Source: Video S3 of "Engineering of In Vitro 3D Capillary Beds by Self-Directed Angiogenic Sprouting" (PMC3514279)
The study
The authors seed human microvascular endothelial cells (hMVECs) in a channel of a PDMS microfluidic device, where they form a monolayer against a collagen I gel held between square PDMS micropillars. In most devices the gel also contains alginate beads. They study how the cells grow into the gel and what they build there.

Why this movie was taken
It follows hMVECs live at an early stage, at the interface between the confluent monolayer and the 3D gel. Imaging is phase contrast at 10×, in grey levels with no fluorescent marker, in a single panel. There are 11 frames, 50 min apart; the printed clock runs from 0 to 8 h 25 min. Scale bar 20 µm. The caption does not state the medium, the day after seeding or whether this gel contains beads, and the objects in the frame are not labelled.

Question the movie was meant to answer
How do endothelial cells at the border of the gel behave over several hours, and do their shape, extent or position change?

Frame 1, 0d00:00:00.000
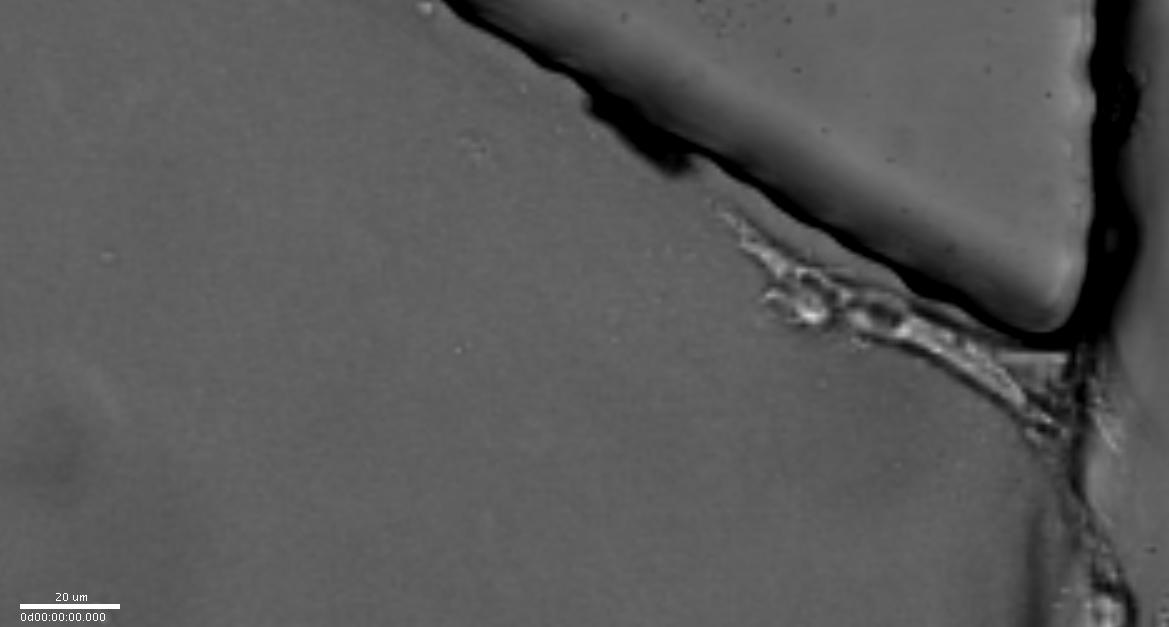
A sheet of human microvascular endothelial cells meets a collagen I gel here, beside the corner of a PDMS micropillar. In the monolayer, these cells are held by cell–cell junctions and by integrin adhesions to matrix. At a gel border, a cell can leave that flat arrangement: in other 3D collagen assays, actin-driven protrusions grip fibrils, actomyosin pulls on them, and membrane proteases such as MT1-MMP open a path. The movie tests whether border cells hold position, retract or invade over about eight hours.

At the start, the endothelium has already sent at least one cell past the border. The broad, featureless area is probably gel, and the textured line running down from the pillar corner is probably the gel edge with cells lying on it. From that corner a slender cell, or two in tandem, stretches roughly 80 µm along the pillar flank and tapers to a fine tip pointing away from the border. This spindle shape suggests traction between a leading process and a rear still anchored near the corner, with the wall possibly acting as a guide. Rounded bodies in its thicker part could be a nucleus, vacuoles or a neighbouring cell; phase contrast alone cannot tell, nor show a lumen. One frame cannot show whether it is advancing.

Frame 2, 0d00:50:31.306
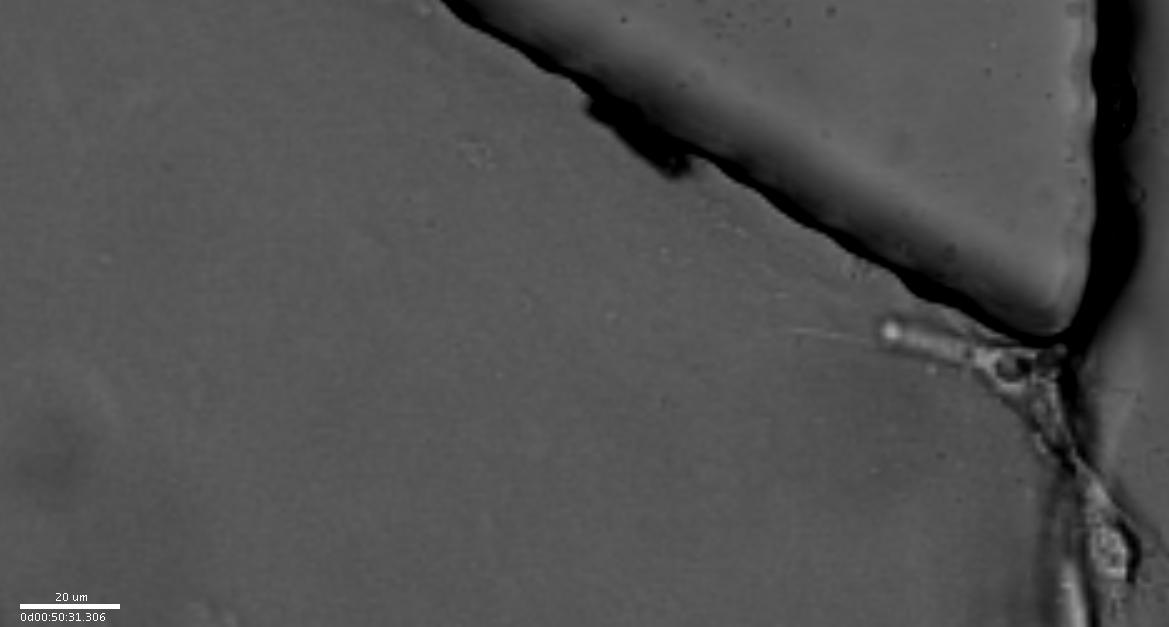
The endothelial cell has pulled back from its excursion along the pillar: the thick process, about 80 µm long before, now reaches only about 40 µm from the corner. Its body came back as well as its tip, since the rounded, vacuole-like bodies that lay roughly 40–50 µm out have gone and one now sits close to the corner. This movie therefore shows retraction first, not steady invasion, at a net 0.8 µm/min or faster if it happened in one burst. Front adhesions probably released while actomyosin hauled the cytoplasm toward the anchored rear; in other endothelial sprouts, a protrusion retracted about 20 µm in some 12 minutes while pulling on its matrix (PMC6946139). Active reversal toward the monolayer is also possible, and 50-minute sampling cannot separate the two.

Faint lines and specks remain along the path the process occupied, including beside its former tip, as expected if it left retraction fibres, membrane remnants or a track in the collagen. The process now ends in a blunt, phase-bright tip with a hair-thin thread running some 18–20 µm ahead of it, perhaps another such fibre, a new filopodium or a tensed fibril. It also angles away from the pillar wall, which weakens wall guidance as the sole explanation. A narrow strand appears to join this cell to a plump neighbour along the gel edge, a possible route for tension.

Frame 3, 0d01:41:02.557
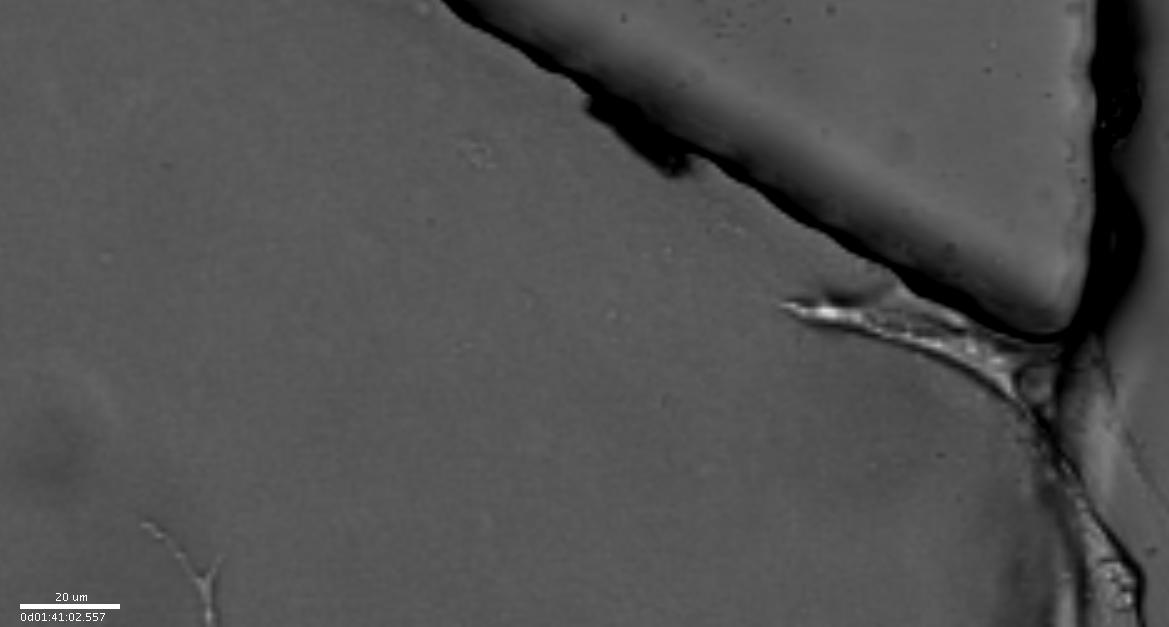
The border endothelial cell has re-extended, so its earlier withdrawal was one phase of a protrusion–retraction cycle. Its process now reaches about 57 µm from the corner, up from roughly 35–40 µm: a net gain of some 20 µm in 50 minutes, or 0.4 µm/min. The blunt tip has become a tapered one, as expected if actin-driven protrusion and new adhesions have resumed. It ends within about 5 µm of where the hair-thin thread ended, so that thread may have been a filopodium or an anchored fibre that the cell followed.

The cell body has broadened against the pillar, with a side extension toward the wall. Its gel-facing edge is a smooth concave arc running into the neighbour along the gel border, suggesting contractile tension between anchored ends. The rounded body stays near the corner.

A second, Y-shaped fine process, more than 20 µm long, has entered the field far from this cell. It is probably the branched leading tip of another endothelial cell exploring the gel.

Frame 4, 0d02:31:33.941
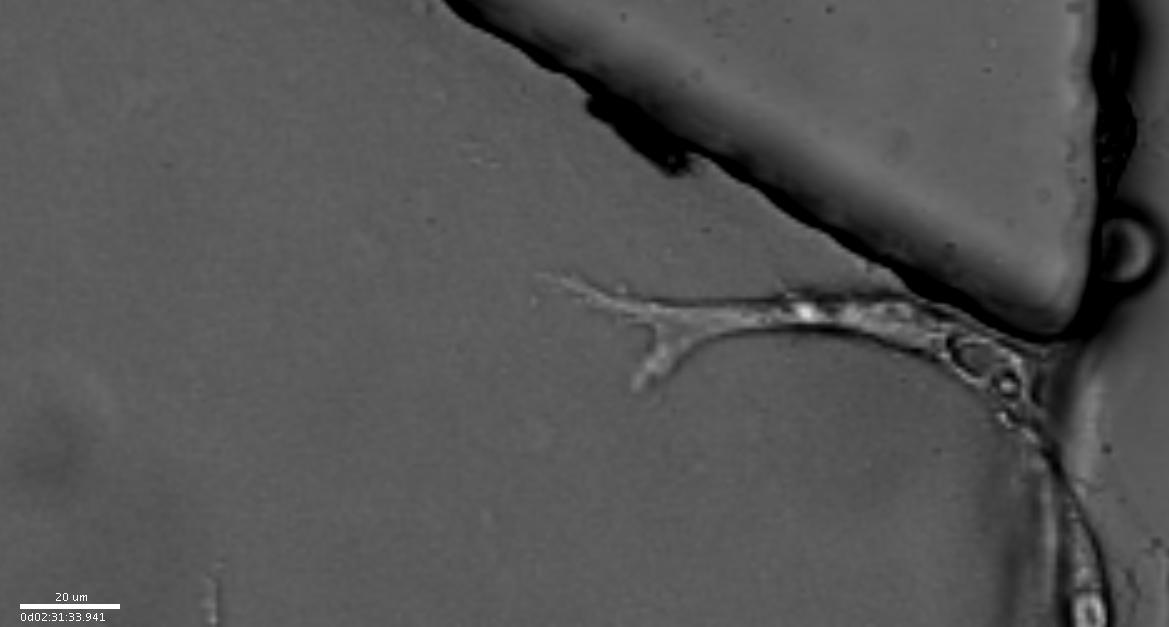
The border endothelial cell has switched to fast outgrowth, pushing its front to about 105 µm from the pillar corner, well past its starting reach of 80 µm. It gained nearly 50 µm in 50 minutes, about 1 µm/min, twice the previous interval's rate. The front has split into a longer arm ending in fine, filopodium-like threads and a shorter, blunter arm of about 12 µm. Such forking suggests two competing sites of actin-driven protrusion. The front now lies far from the pillar wall, so gel fibrils probably provide its grip.

The cell body stays attached near the corner and its gel-facing edge remains concave, consistent with tension between front and rear. A clear oval body about 10 µm long and a smaller bright one now show there; these could be a nucleus and a vacuole, but no lumen can be inferred.

The distant Y-shaped process has lost its fork and shortened to a thread, so it too retracts, independently of this cell's advance.

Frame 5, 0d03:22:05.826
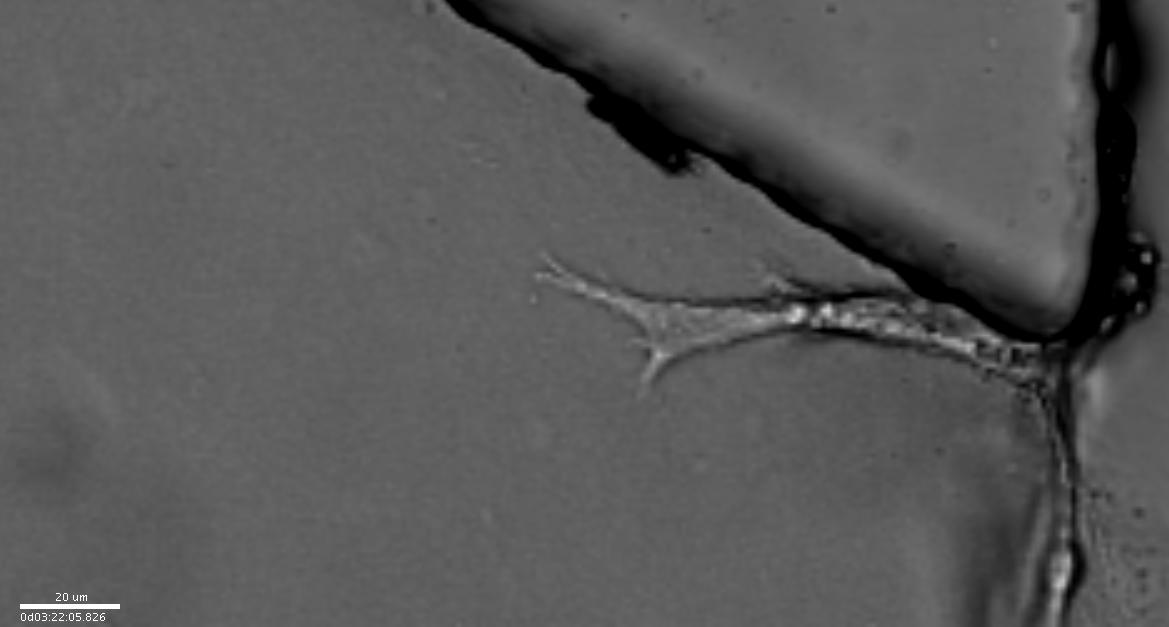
The border endothelial cell has paused its outgrowth and is reshaping what it gained. Its longest arm still reaches about 105 µm from the corner, so the roughly 1 µm/min burst has ended without retraction, which suggests the front adhesions are holding. Behind the tips, cytoplasm has widened into a thin triangular web between the two arms, probably a lamella spreading between anchored points. The shorter arm has sharpened from blunt to thread-like without advancing, and a small side spike now points toward the pillar flank.

At the rear, the clear oval and bright round bodies no longer stand out, leaving granular cytoplasm. A vacuole could have collapsed, or a nucleus moved or left focus. The neighbour's strand now runs straighter beneath the corner and its bright body lies nearer, consistent with tension or migration toward the gel.

A rounded body on the opposite pillar flank has become a cluster of small beads, possibly a cell blebbing or fragmenting. The distant thread has left view.

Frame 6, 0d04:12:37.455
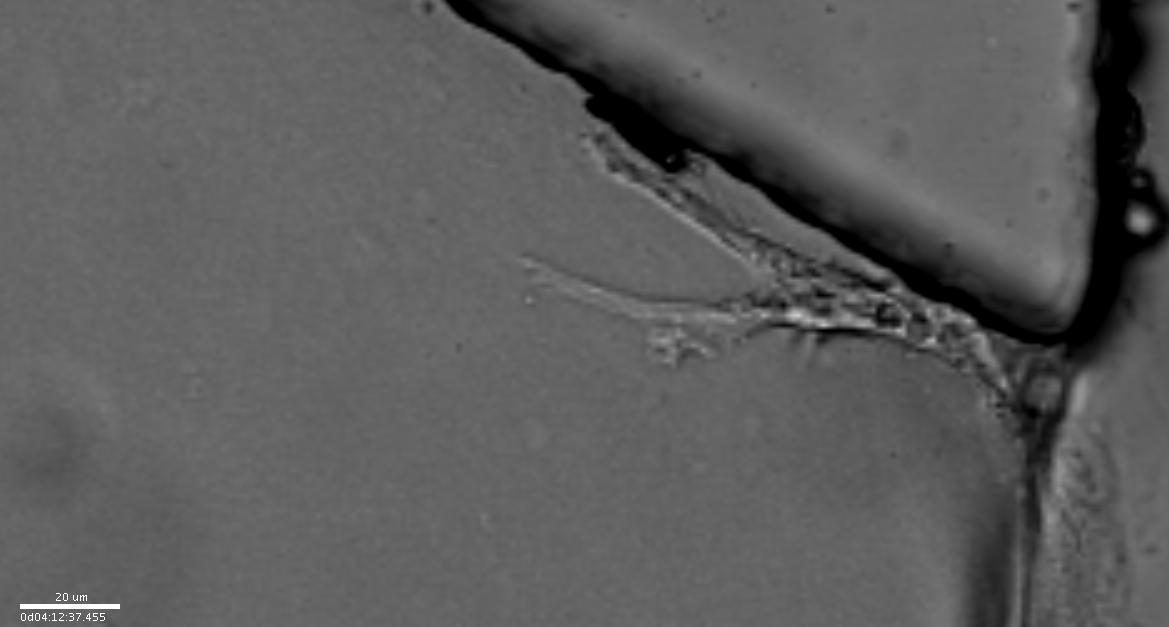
The endothelial cell has redirected its growth. The small side spike has become a broad branch about 45 µm long, gaining roughly 0.9 µm/min, as fast as the earlier burst. It runs nearly parallel to the pillar flank, so wall guidance, doubted earlier, looks plausible again, though a second cell sliding alongside could look the same.

The older arm still reaches about 110 µm, level with the new branch, but its triangular web has collapsed to a narrow strand and the shorter arm to a ragged remnant. Cytoplasm and actin assembly have probably shifted to the new branch while the old tip stays anchored. Granular, vacuole-rich cytoplasm has also gathered at the fork.

Beneath the corner a clear round body about 8 µm wide is visible as the neighbour's bright body leaves its former place, perhaps a follower moving up. A similar body sat there at 1:41, so it could instead be a nucleus or vacuole that has come back into view. The tissue just below the corner has also shifted several micrometres toward the gel, consistent with pull from the extended process or with cells moving up. Behind the border, a flattened cell with an oval, nucleus-like outline is now visible. The beaded cluster on the opposite flank is mainly one round body again, which weakens the fragmentation reading.

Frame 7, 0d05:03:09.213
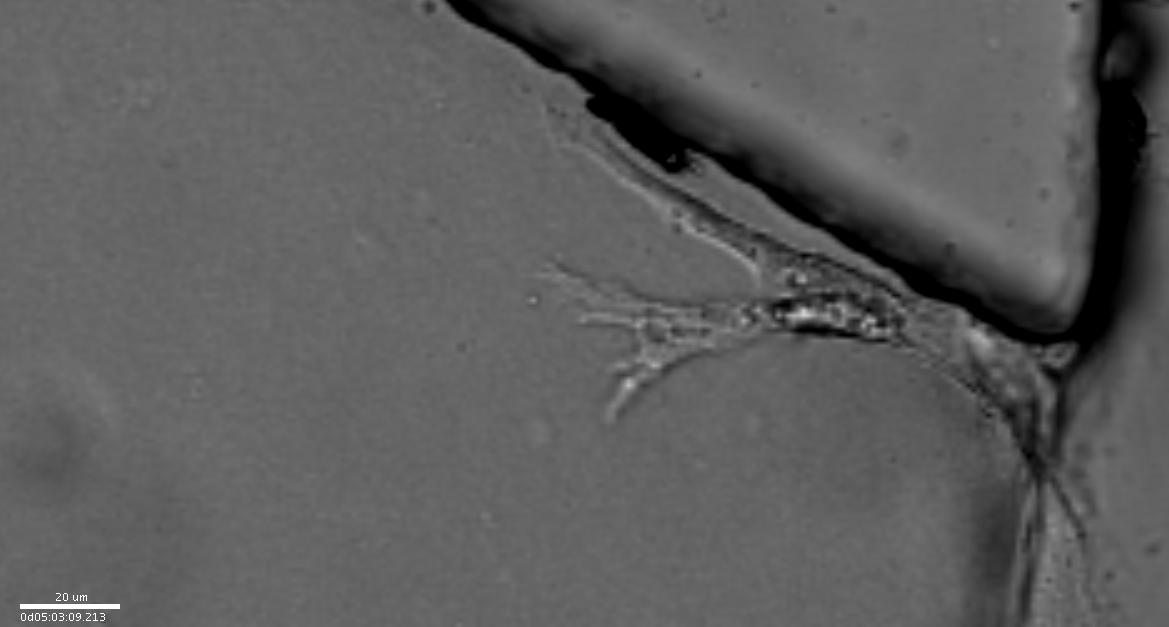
The endothelial cell is now moving its bulk forward as well as its tips. The granular, vacuole-rich cytoplasm has packed into a compact body about 27 µm long behind the fork. Its rear edge has advanced some 13 µm, leaving smoother, thinner material toward the corner. Actomyosin contraction at the rear probably pushes or pulls the contents toward the anchored front.

That front has reopened as a fan: the ragged remnant has sent out a new arm nearly 20 µm into the gel, while the oldest tip has slipped back about 5 µm. The wall-parallel branch has gained roughly 9 µm, far slower than before. Its smooth texture and separate outline beside the granular body strengthen the idea that it is a second cell.

At the corner, the clear round body has gone and a stretched cell fills its place. Strands now converge below it, one running back behind the border, as expected if a follower is being drawn in under tension. The rounded body on the opposite flank has left its place.

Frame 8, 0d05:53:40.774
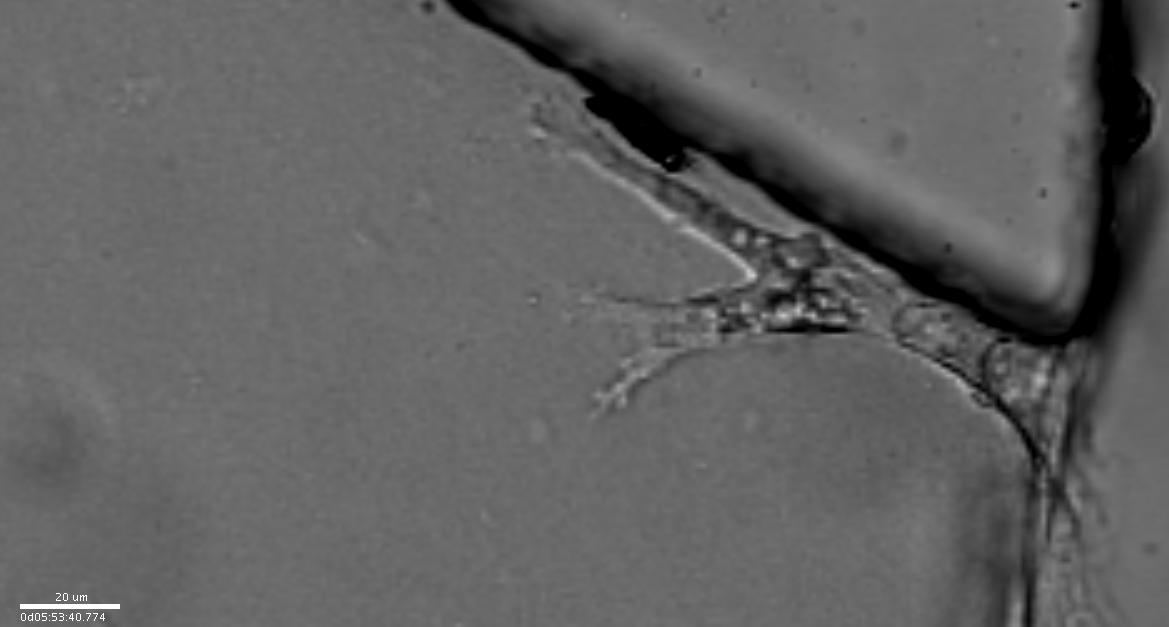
The endothelial cell keeps hauling its contents forward while its stalk fills in behind. The vacuole-rich cytoplasm has moved another 8–12 µm toward the fork, about 0.2 µm/min, similar to the previous interval, while the tips have gained little. The oldest arm has withdrawn roughly 9 µm and the fan has thinned to two arms, with only the lower one edging forward. This looks like consolidation, with weaker adhesions released and the cell body catching up.

Granular material now also enters the base of the wall-parallel branch, which has thickened and ends in a blunt, ruffled tip. That continuity weakens the second-cell reading favoured earlier, though overlapping cells could look alike.

Near the corner, two curved outlines have appeared in tandem, both bulging toward the front. They could be leading edges of follower cells, nuclei or large vacuoles; a forming lumen cannot be established by phase contrast. The stalk's gel-facing edge is now a sharper concave arc, consistent with sustained tension back to the border.

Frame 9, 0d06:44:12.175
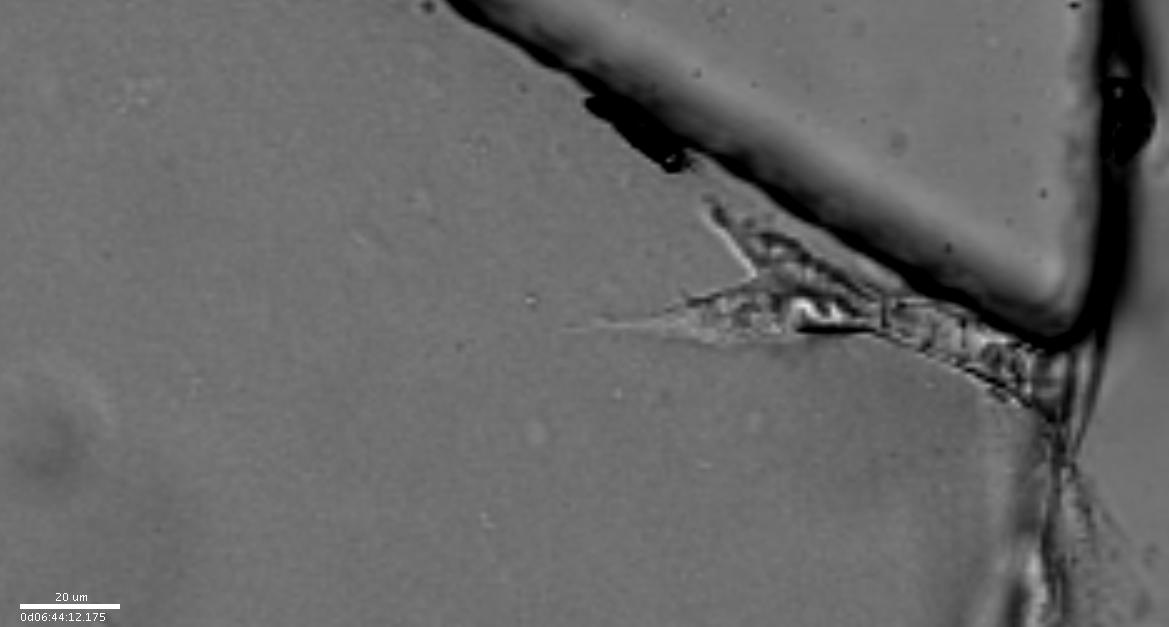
The endothelial cell has pulled back most of its wall-parallel branch and now reaches into the gel with one main leading process. That branch shrank from about 54 to 17 µm beyond the fork, a withdrawal of roughly 0.75 µm/min, comparable to the first retraction. Its adhesions probably released and actomyosin hauled the cytoplasm back. If it was instead a second cell, that cell has backed up. A stub with a sharp edge remains, so the branch is shortened and not lost.

The two-armed fan has become a single tapered tip, still about 100 µm from the corner, so the gel-pointing front loses side arms but keeps its reach. The notch between the branches has barely moved, suggesting a stable anchor. The forward hauling of cytoplasm has stalled: the body is slimmer, and its dark lower margin lies some 5 µm further back.

Behind it, short transverse lines and granules replace the two curved outlines, possibly cell borders or folds in a compressed stalk. The stalk's gel-facing arc has flattened, and the point where strands converge below the corner has moved about 5 µm back toward the monolayer, consistent with the balance of pull shifting toward the border.

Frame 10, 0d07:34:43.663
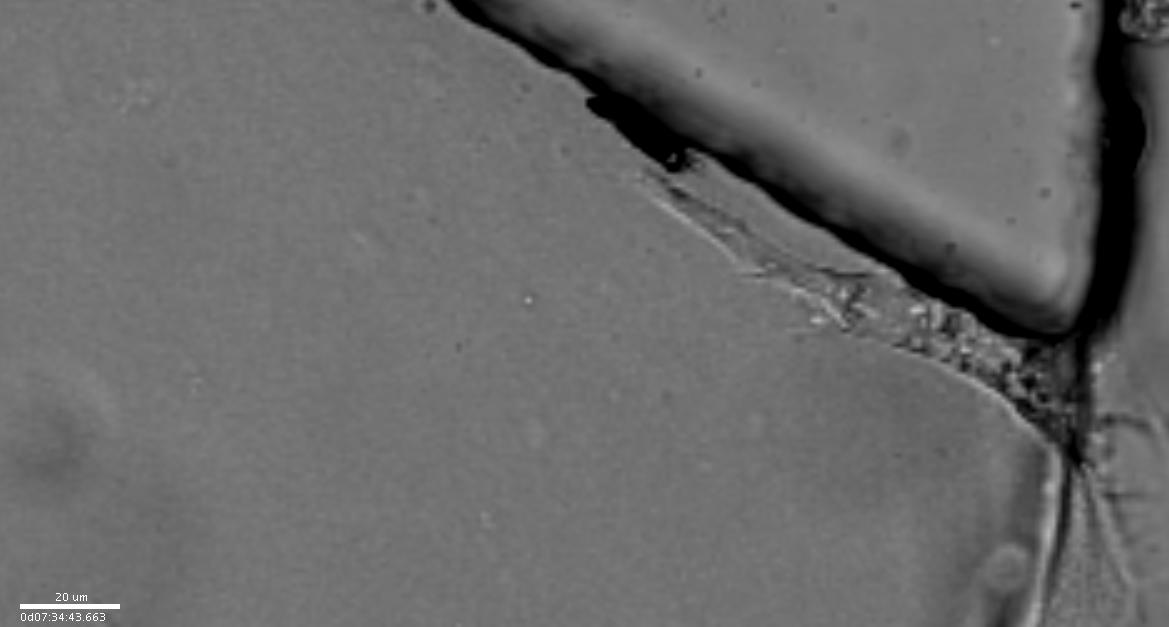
The endothelial cell has reversed its choice of front: it has withdrawn the gel-pointing process and extended again along the pillar. The gel-pointing process lost nearly 50 µm, about 0.9 µm/min, leaving only short bright remnants near the former fork, so its long-lived adhesions have probably failed. The wall-parallel branch now reaches some 30 µm beyond the fork, up from 17, as a thin, pointed sheet, so its previous withdrawal was temporary. A second cell sliding along the wall remains possible.

The compact vacuole-rich body has gone from behind the fork, and granular material now fills the stalk nearer the corner. Cytoplasm has probably been hauled rearward, undoing the earlier forward transport, though a follower cell could also supply these granules. The gel-facing edge forms one smooth concave arc toward a tight junction of strands, consistent with tension along the border, and that junction has moved about another 4 µm back toward the monolayer. Behind it, lines fan into a flattened cell, probably its stretched edges or stress fibres.

